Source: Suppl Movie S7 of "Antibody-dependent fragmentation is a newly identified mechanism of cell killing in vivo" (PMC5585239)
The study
The authors image the liver of living, anaesthetised mice by spinning-disk confocal intravital microscopy. They ask how an injected antibody against the chemokine receptor CXCR3 (clone CXCR3-173) affects invariant natural killer T (iNKT) cells in the sinusoids, and what part Kupffer cells (resident liver macrophages) play.

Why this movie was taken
It belongs to the experiments testing whether iNKT cell motility matters. A CXCR6-GFP mouse received αGalCer, a lipid ligand of iNKT cells used here to alter their motility, together with CXCR3-173 antibody. Bright green: GFP+ cells, mostly iNKT cells (about 60–80% in this liver). Dull green: hepatocytes. Blue: sinusoid vessels (anti-PECAM-1). Magenta: Kupffer cells (anti-F4/80). Single panel. The legend states imaging began immediately after injection, 4 frames per min for 30 min; the file has 105 frames, so the exact span is unsure. No clock is printed. Scale bar 25 µm.

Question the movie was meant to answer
After this combined treatment, how do the bright green cells move, and does what happens to them at Kupffer cells depend on their motility?

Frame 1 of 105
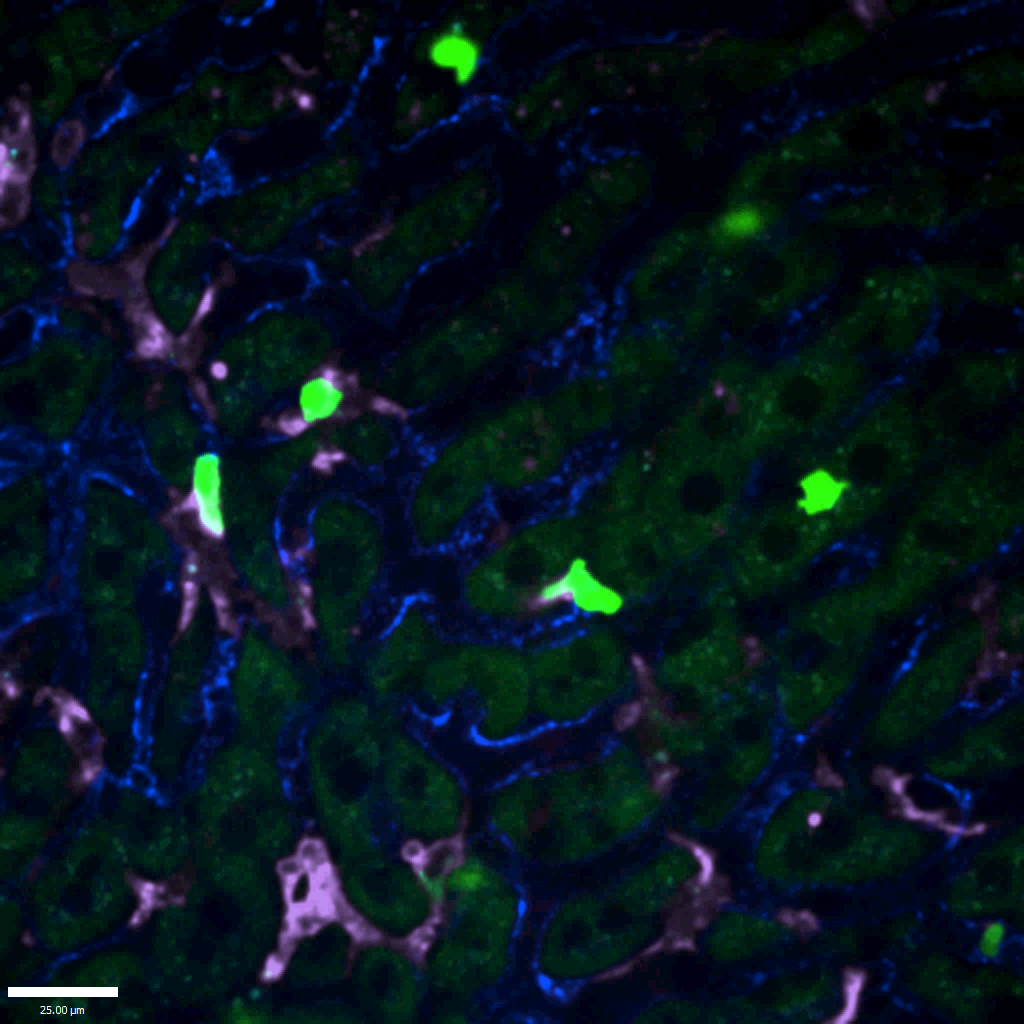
In the liver, blood filters through sinusoids, narrow PECAM-1-lined channels between plates of hepatocytes, which appear here through their faint autofluorescence. Kupffer cells sit inside these channels, and their branched F4/80+ bodies reach across the lumen to sample passing blood. The bright CXCR6-GFP cells are mostly iNKT cells, though some will be other CXCR6+ lymphocytes. In unperturbed liver, iNKT cells are known to patrol by crawling along sinusoids, with or against flow, and to slow or stop when their T-cell receptor recognises lipid on CD1d, which Kupffer cells can present. αGalCer should engage that stop signal, while CXCR3-173 may coat the cells and make them targets for Kupffer cell Fc receptors. The combination asks whether a cell must crawl into a Kupffer cell for anything to happen to it there.

At the start, the GFP+ cells are sparse and intact. One rounded cell and one elongated cell, stretched along its sinusoid, already lie against Kupffer cells; a third, irregular cell with a short projection touches a small F4/80+ patch. Others, including a spiky-edged cell, have no obvious Kupffer partner in this plane. Elongation and projections suggest crawling, but a single frame cannot show movement, nor distinguish contact from adhesion or uptake.

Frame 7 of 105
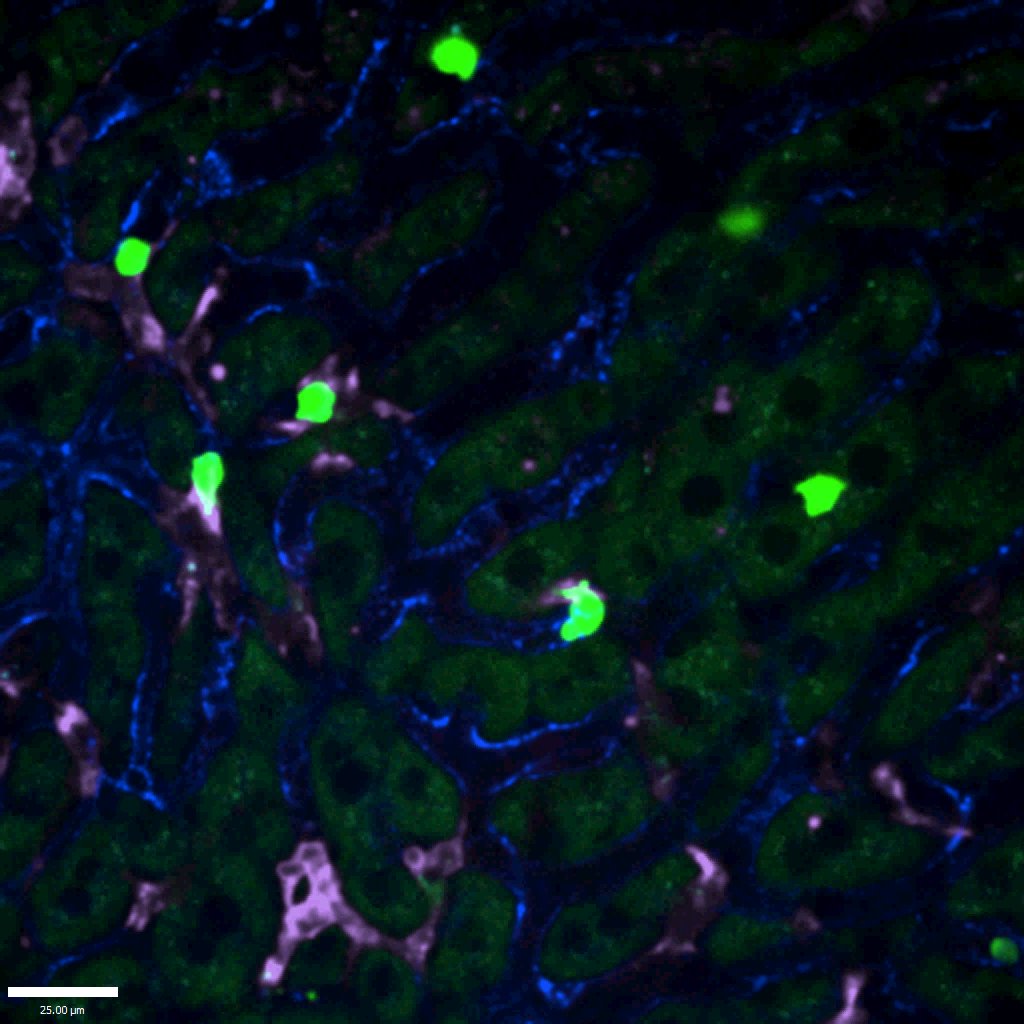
Most resident GFP+ cells are now nearly stationary, reshaping where they sit rather than patrolling. Over about 1.5 min at the stated rate, the rounded cell stays on its Kupffer cell, and the cell at the top and the spiky one, which lack an obvious Kupffer partner, barely shift. This fits an αGalCer stop signal, though antibody effects cannot be separated here.

Contact itself is dynamic. The irregular cell keeps its projection anchored along the small F4/80+ patch, then draws it in and compacts against the patch; F4/80 signal now overlaps its edge and body. The elongated cell shortens, leaving a tapered end in its Kupffer cell. Tightening adhesion or early wrapping by the macrophage could explain both, but overlap in one plane does not prove uptake.

A round GFP+ cell appears beside another Kupffer cell between two consecutive frames. That is probably too abrupt for crawling and suggests capture from blood flow, although entry from another focal plane is possible.

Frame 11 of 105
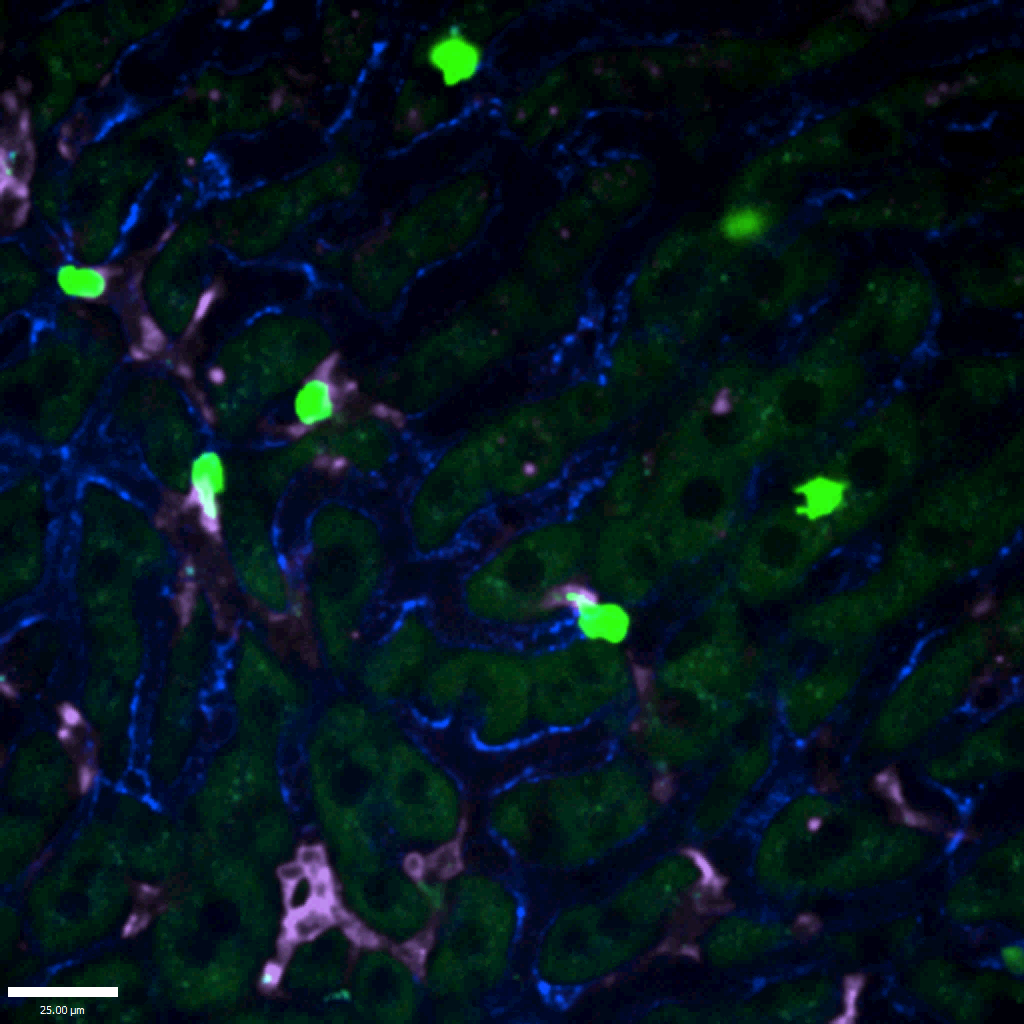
The arrest is not complete: the newly arrived GFP+ cell keeps moving while its longer-settled neighbours hold position. It travels roughly 13 µm in about a minute along a dim arm of its Kupffer cell. More than half of that comes in the first step; it then slows sharply and elongates, still linked to a thin F4/80+ process at one end. Such braking could reflect flow-assisted movement giving way to firm adhesion, or an αGalCer/CD1d stop signal taking hold; antibody bridging to Fc receptors is another possibility.

The irregular cell shifts its body about 5 µm away from its F4/80+ patch but stays tethered by a narrow extension. This weakens my earlier suggestion of early wrapping, because F4/80 no longer overlaps the body.

The rounded and tapered cells remain on their Kupffer cells, intact and bright. The spiky cell remakes its projections without travelling, so its cytoskeleton is active although it is not migrating. No cell shows clear engulfment yet.

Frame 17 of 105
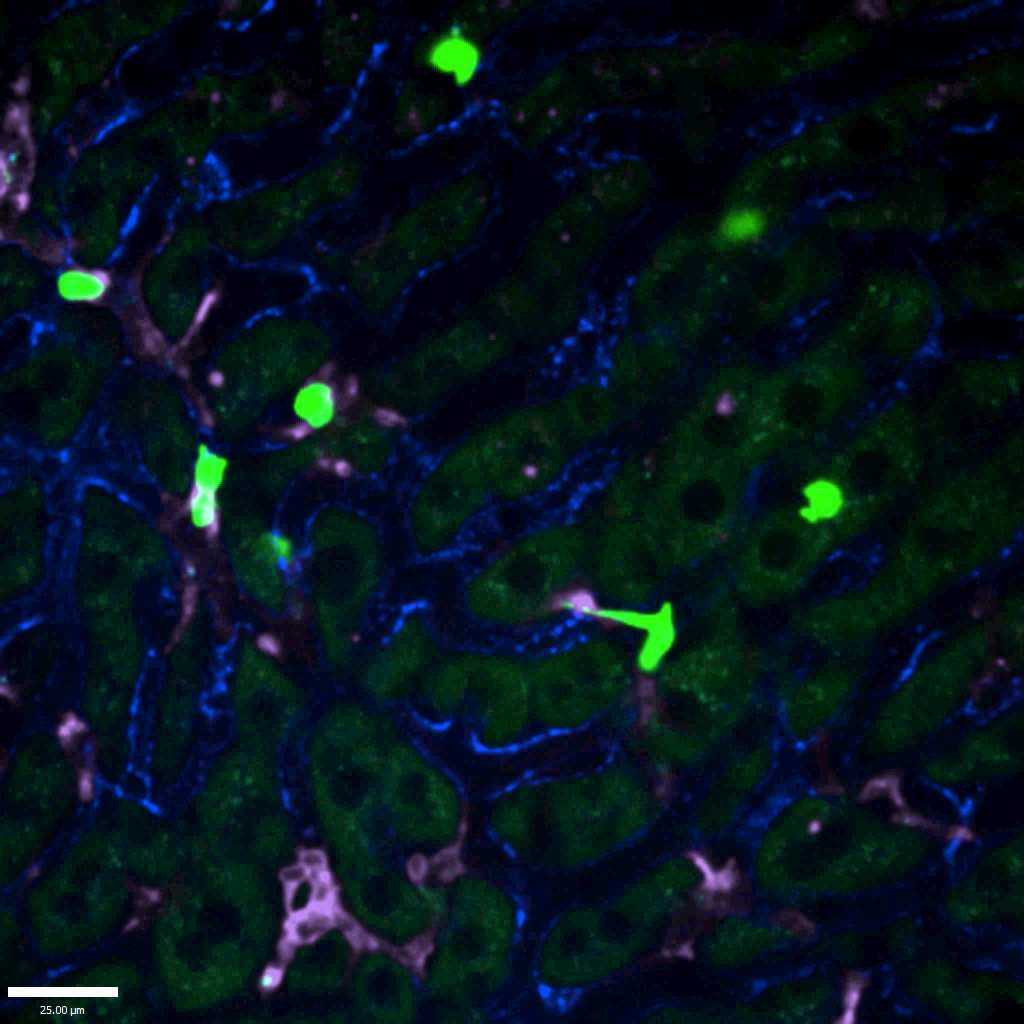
The αGalCer stop signal, if it is acting, does not hold every cell: the irregular GFP+ cell is crawling away from its small F4/80+ patch while its rear stays attached. Over about 1.5 min its body advances roughly 12 µm, drawing the short tether into a thin strand. Its front then forks into two lobes, and the lower one lengthens toward another F4/80+ process. Flow could help stretch the tether, but competing fronts suggest active, actin-driven exploration, perhaps at a sinusoid branch. The persistent rear attachment could be receptor adhesion or antibody bridging to Fc receptors; the movie cannot tell which.

The newly arrived cell has now stopped beside its Kupffer cell, consistent with firm adhesion. The tapered cell's lower end has broadened where it overlaps F4/80, suggesting closer contact or early wrapping, while its free end keeps reshaping. The rounded cell stays put and intact. A small, faint GFP signal also emerges beside a PECAM-1+ wall, probably part of a cell entering the plane.

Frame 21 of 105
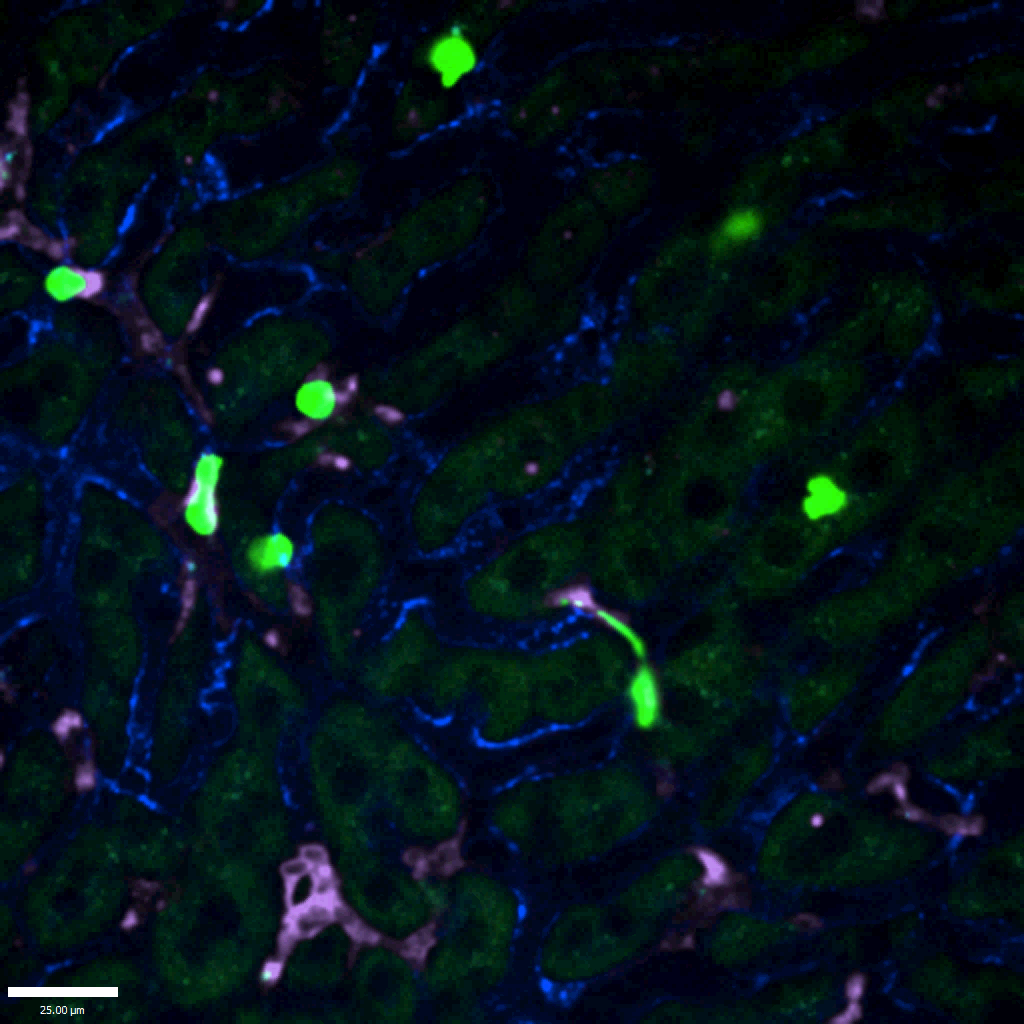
The irregular GFP+ cell has resolved its two competing fronts and is crawling into one branch: the upper lobe disappears within about 15 s, while the lower front advances roughly 13 µm in a minute. That lies in the range reported for patrolling iNKT cells, so αGalCer has evidently not stopped this cell, if it is an iNKT cell. It passes over the next F4/80+ process without pausing, so touching a Kupffer cell is not enough to capture it. Yet its tail stays pinned at the first F4/80+ patch, leaving a thin strand of about 18 µm. Rear de-adhesion is apparently failing while the front pulls, perhaps through antibody–Fc receptor bridging or a firm adhesive synapse.

The newly arrived cell had not fully stopped, as I suggested: it rounds up and slides about 3–4 µm, with F4/80 capping one side. F4/80 still overlaps the tapered cell, without clear engulfment. The faint signal by the PECAM-1+ wall has become a bright, rounded cell, supporting entry into the plane.

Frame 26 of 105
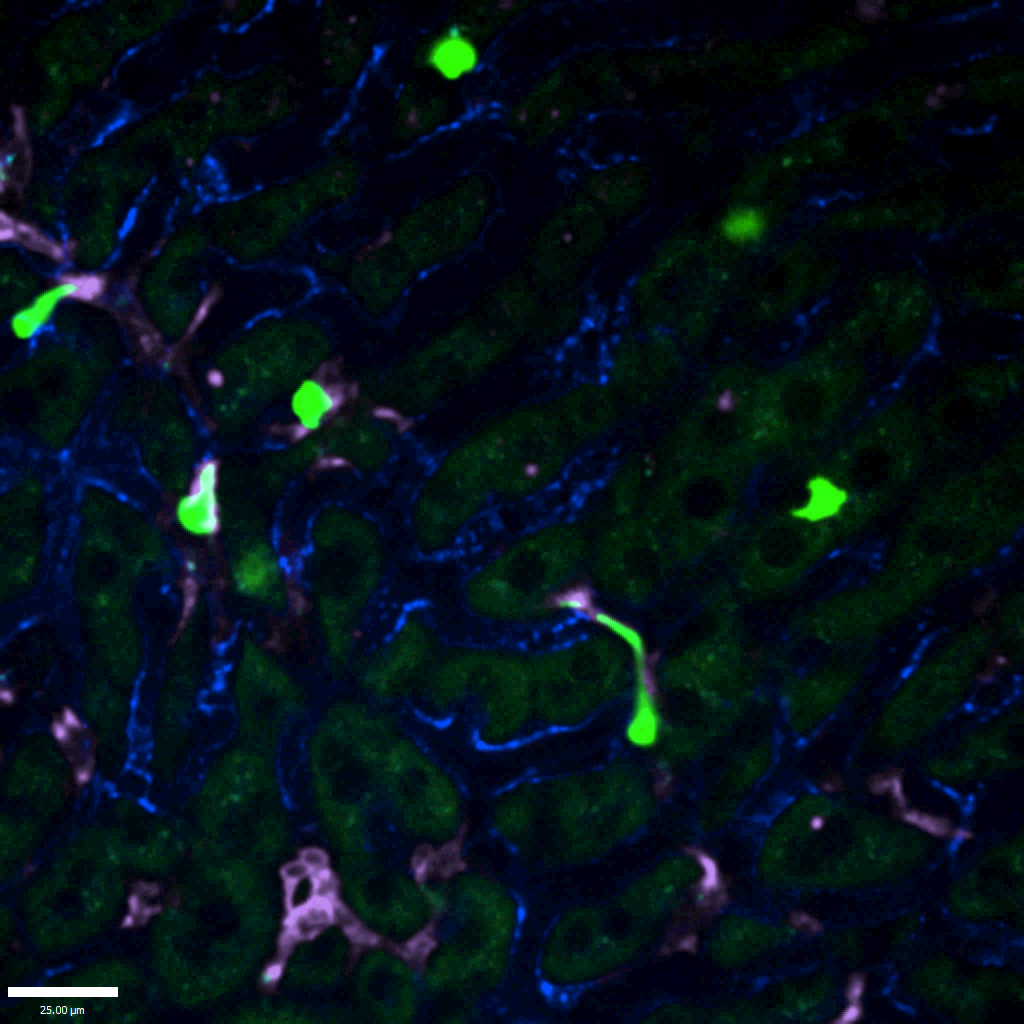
A second GFP+ cell now behaves like the irregular one, leaving its Kupffer cell front-first while its rear stays attached. The recent arrival, capped on one side by F4/80, elongates, forks briefly, then commits to one lobe. Its front advances about 12 µm in roughly 75 s, drawing its rear into a taper still on the macrophage. The repeated pattern strengthens the idea that rear release, rather than propulsion, is the weak step here, although Fc-receptor bridging remains only one possible anchor.

The irregular cell has slowed: its front gains only about 4 µm while the tether lengthens and thickens and the body shrinks, as if cytoplasm were redistributing into the held tail.

On the tapered cell, F4/80 overlap spreads along one flank and persists, consistent with tightening contact or partial wrapping; it remains bright, without clear uptake. The spiky cell still only reshapes.

The cell by the PECAM-1+ wall blurs and dims as it shifts, more likely leaving the focal plane than dying.

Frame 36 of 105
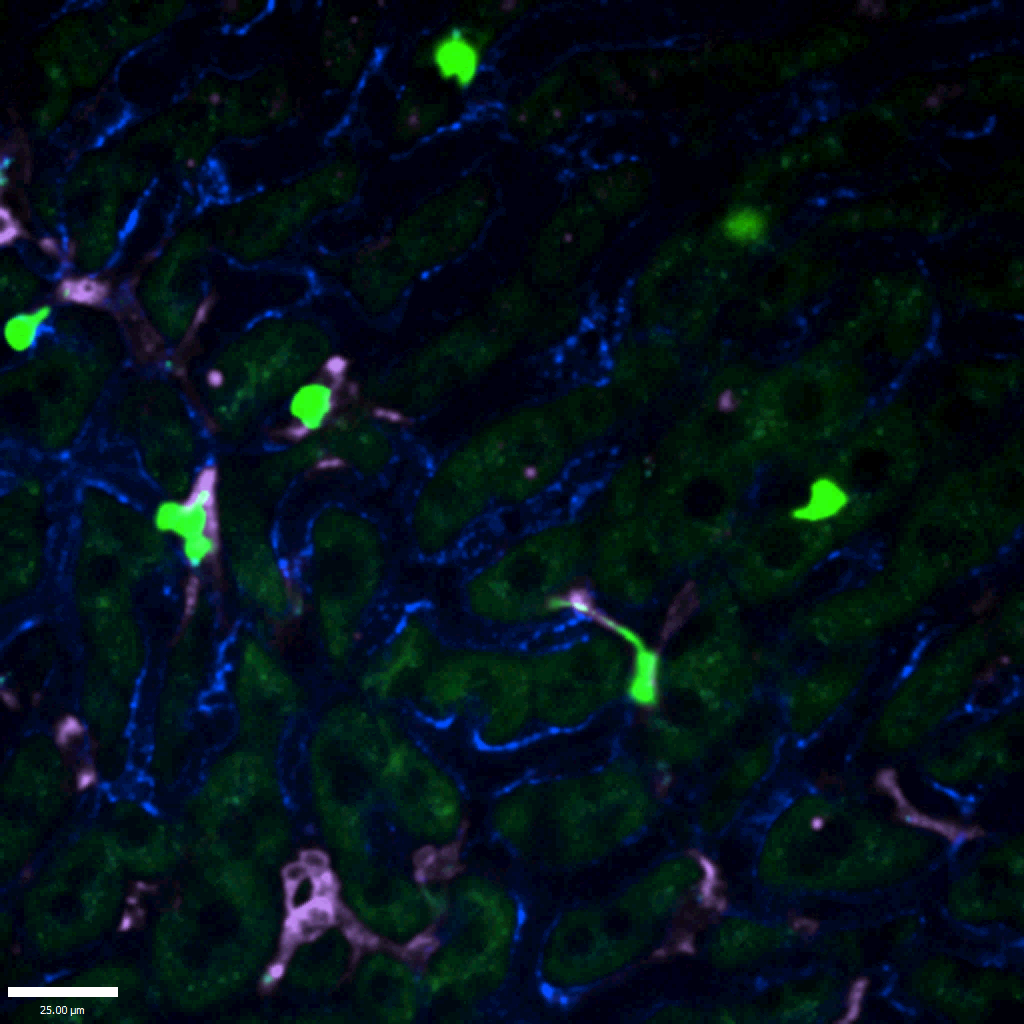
The two tethered GFP+ cells now resolve the conflict between a pulling front and a held rear in opposite ways. The cell leaving its Kupffer cell breaks away: within about 30 s its tail thins to a strand and parts from the F4/80+ body, then shortens as the cell rounds up a few micrometres away. A tiny GFP speck at the edge of the F4/80 signal remains beyond the gap, so the neck, rather than the anchor, probably gave way and the Kupffer cell kept a trace of the cell. The body itself was not captured. The irregular cell instead reverses. A bulge swells behind its front as the front bulb shrinks; the two merge, leaving the leading end about 9 µm back. Cytoplasm is probably flowing rearward, from lost front adhesion or a polarity switch, while the tail stays pinned.

The tapered cell shortens its arm along the F4/80+ flank and extends two new lobes, weakening my suggestion of progressive wrapping, although the arm's tip is still held in F4/80 signal. F4/80+ processes remodel around the rounded cell, which remains whole and bright.

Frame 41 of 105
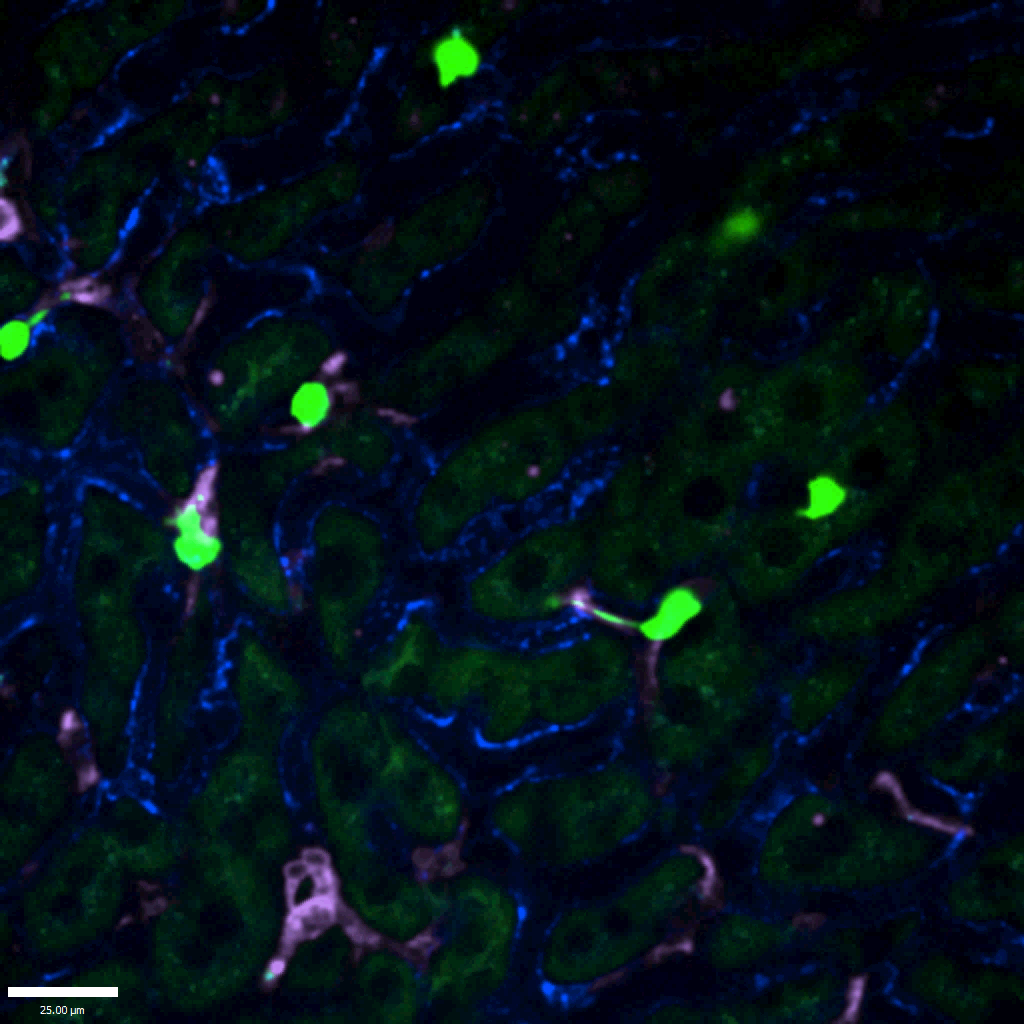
The tapered GFP+ cell now leaves a piece of itself on its Kupffer cell. As it withdraws its narrow arm down the F4/80+ flank, the arm's tip stays put, pinches off within about 30 s and remains as a small GFP speck inside the F4/80 signal. The cell is reshaping rather than migrating, so retracting against a held tip is enough to break off a fragment. The rest of the cell retracts its side lobe and rounds up, bright and whole.

The recent arrival shows the same kind of trace: its GFP speck stays on its Kupffer cell with no continuous strand to the shortened tail, which itself begins to thin near the body.

The irregular cell is re-choosing its route rather than stopping. Over about 75 s it withdraws its lower arm by roughly 15 µm to the branch point while a new front advances into the other branch over a dim F4/80+ process. This fits a polarity switch, with actin-driven protrusion at the new front and contraction of the old one, and shows that the earlier reversal was not the start of arrest. Its tail stays pinned at the first F4/80+ patch and thins again, so changing the direction of pull has not released it. The spiky cell mostly retracts its projection, without travelling.

